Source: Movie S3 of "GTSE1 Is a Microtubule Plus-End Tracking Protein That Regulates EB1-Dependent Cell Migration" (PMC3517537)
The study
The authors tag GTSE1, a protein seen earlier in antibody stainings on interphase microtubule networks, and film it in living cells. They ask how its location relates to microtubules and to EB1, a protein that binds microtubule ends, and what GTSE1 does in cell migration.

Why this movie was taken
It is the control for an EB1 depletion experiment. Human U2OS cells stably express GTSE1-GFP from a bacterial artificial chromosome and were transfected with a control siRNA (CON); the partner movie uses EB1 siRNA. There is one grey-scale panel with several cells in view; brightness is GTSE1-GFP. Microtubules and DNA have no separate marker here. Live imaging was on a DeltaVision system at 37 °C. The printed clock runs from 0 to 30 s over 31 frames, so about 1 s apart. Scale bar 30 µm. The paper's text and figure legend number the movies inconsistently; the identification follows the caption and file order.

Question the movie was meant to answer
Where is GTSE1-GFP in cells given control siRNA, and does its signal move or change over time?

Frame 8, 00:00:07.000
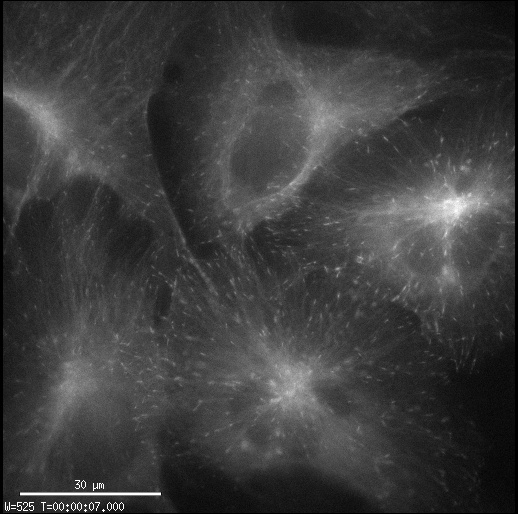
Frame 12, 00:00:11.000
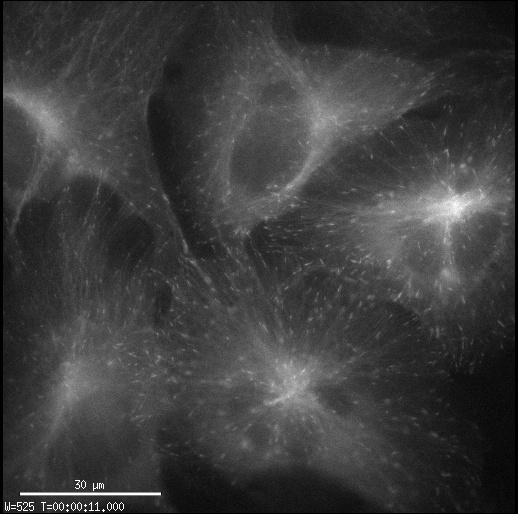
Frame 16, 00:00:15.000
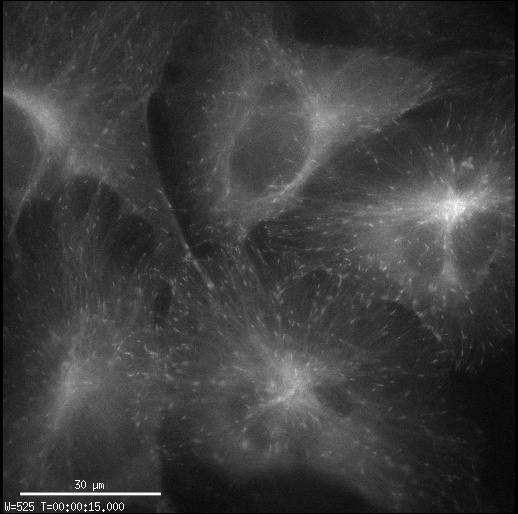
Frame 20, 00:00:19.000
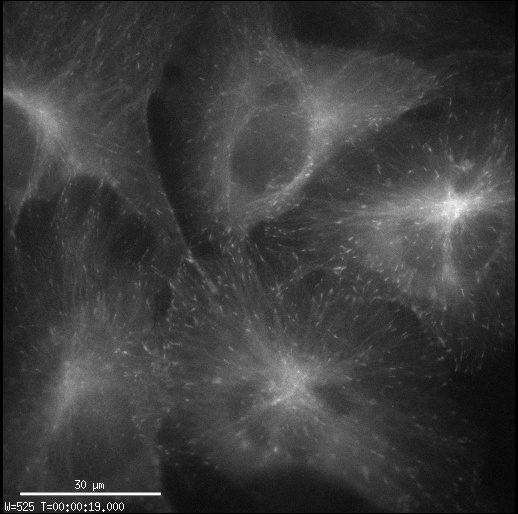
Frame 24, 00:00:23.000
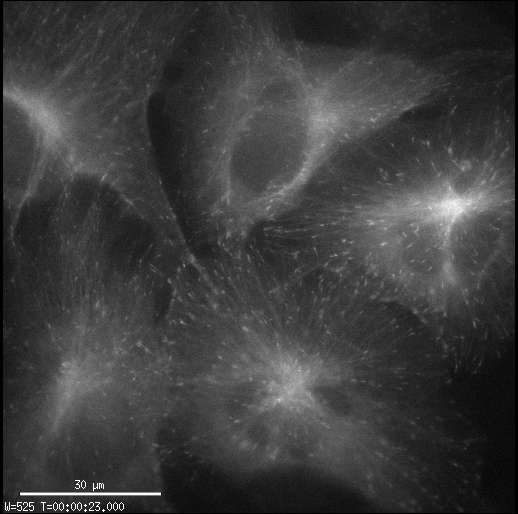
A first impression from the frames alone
GTSE1 stays visible as dashes on microtubule ends that have almost stopped at a fixed limit. Seen: the outer limit of this row does not advance, while dashes behind it approach and slow. The dashes at the limit remain visible for many seconds and do not look obviously shorter than moving ones. Known: for a protein that binds new lattice and is lost as it ages, comet length should fall when growth slows, and a stalled end should lose its comet within seconds. Inference: GTSE1 may be held at captured ends by something other than growth-dependent EB1 binding, or these ends grow in short bouts, or new ends replace old ones too quickly to resolve. The last option is the most ordinary. Length has not been measured, and blur sets a minimum apparent length.

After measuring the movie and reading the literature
Protein dashes linger where microtubules slow down
In one filmed cell, glowing GTSE1 dashes slow as they near a fixed line and stay visible there for about ten seconds, but 9 of 10 tracks that end there dim and new dashes arrive at the same spots, so nothing yet requires a special way of holding the protein; the cause was not tested.

The decisive tests, EB1 imaged on the stalled ends, an edge or tubulin marker and bleaching of single dashes, cannot be made from this movie. What follows separates what is seen from the untested cause.

Microtubule-end dashes of GTSE1 approach a line and slow. The front of the row stays at one place in 29 of 31 frames, and inward speed falls from 0.32 um/s far away to almost zero at the line, with no average loss of brightness. Drift, bleaching and repeated frames do not explain it. Of three boxes along the line, one is bright in 26 of 27 frames from frame 5, one mainly from frame 15, and one stays dim.

The lingering signal is not shown to be single held dashes. Successive tracks of about ten seconds reach the same places, and 9 of 10 tracks ending near the line dim, while one brightens.

Dash length at the line could not be measured (2 overlapping tracks). Across 895 tracks it falls from 0.91 um in fast ends to about 0.70 in slow ones, near the blur width, and S5 repeats this; the very slowest bin here reads 0.76, and peak contrast is flat. Blur hides much of any further shortening.

Selected arrest sites elsewhere fade over 5-8 s (26 events here, 36 in S5), with a later rise in this movie. Those events favour survivors. In S1, one apex spot loses most of its signal within a second while tubulin there remains, but another edge spot brightens while slowed and still creeping. These two cases point in opposite directions.

Comparable dashes are not seen after EB1 depletion or in two frames of the EB1-binding mutant, which argues against retention without EB1, although stalled ends were not shown to be present there. In the EB3 movie six persistent GTSE1 detections also keep EB3, yet eighteen persistent EB3 detections carry weak GTSE1, so identical behaviour is not shown.

The parts of the paper read, and Figs 1, 2, 3, 5 and S2, report EB1-dependent tip tracking but no dwell or length at slowed ends. Nearest known work shows captured ends at the cortex alternating short growth and shrinkage, EB3 comet length following growth speed, and EB signal decaying over seconds after growth stops.

I conclude, at about 78%, that this is slow or intermittent growth plus new arrivals carrying EB-bound GTSE1: an ordinary case of a known kind. Longer-lived EB sites at captured ends remain possible, at about 12%.

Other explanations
(1) Retention independent of growth-dependent EB1 binding, about 5%. For: about 10 s signal, no average brightness loss. Against: no comparable dashes in S4 or the 2 S6 frames; 1 S1 apex spot lost quickly. Caveats: nobody showed that stalled ends were present in S4; S4 does have static bright spots (23 tracks below 0.05 um/s, contrast 19.7), judged vesicle-like by eye only; its background is higher (88-100 against about 50), which lowers relative amplitude.
(2) EB sites, and GTSE1 with them, last unusually long at captured ends, about 12%. For: 71% of arrest-site signal left at 5 s in both movies, longer than the about 2 s EB3 decoration time in HT1080 cells (PMC8606533); S1 edge spot brightens. Against: survivor selection, residual growth, refill.
(3) Pure replacement of short-lived comets, within the remaining 5%: replacement is seen, but single tracks last 9-12 frames near the limit, so it is unlikely to be everything; the linker could also join two comets.
(4) Drift, focus or vesicles: unlikely, since spots arrive along tracks and drift is 0.1 px.
EB3 test (S8, first 16 frames, prophase, EB3-selected, frame interval not established): 6 detections where GTSE1 persists also keep EB3 (13.6 to 11.8 for four frames, then 7.9), but 18 detections where EB3 persists have weak GTSE1 (3.7-4.7 against random 2.5), so the two are not shown to behave identically.

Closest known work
Nearest, opened in passages: PMC1971230: in myoblasts most microtubules reaching the cortex stop and enter a captured state of very short alternating growth and shrinkage, for minutes, needing EB3. Same: ends held at a limit. Differs: tubulin label, cell type, no GTSE1, no comet length. PMC8606533, opened in passages: EB3 comet length correlates with preceding growth speed, decoration time about 2 s, HT1080 cells. PMC4829430, opened in passages: EB (Mal3) signal decays at 0.33 per s after growth is stopped in vitro. PMC5383399 (KIF21B pausing): abstract only. Left as new: only that GTSE1-GFP in U2OS cells shows the length-speed relation (2 movies) and lingers where ends slow (1 limit zone, plus selected arrest events).

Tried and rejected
Length at the limit: 8 points from 2 overlapping tracks, not used. Within-track speed-amplitude correlation: median rho 0.05 (302 tracks) and 0.07 (314), so slowing was not shown to dim dashes in general. First S8 analysis mixed stitched segments and later mitotic stages and included the centrosome; redone on frames 1-16 with the centrosome excluded. S4 speed bins have too few tracks for a length test. Seven literature searches gave no direct test of GTSE1 at stalled ends; absence in these searches is not proof.

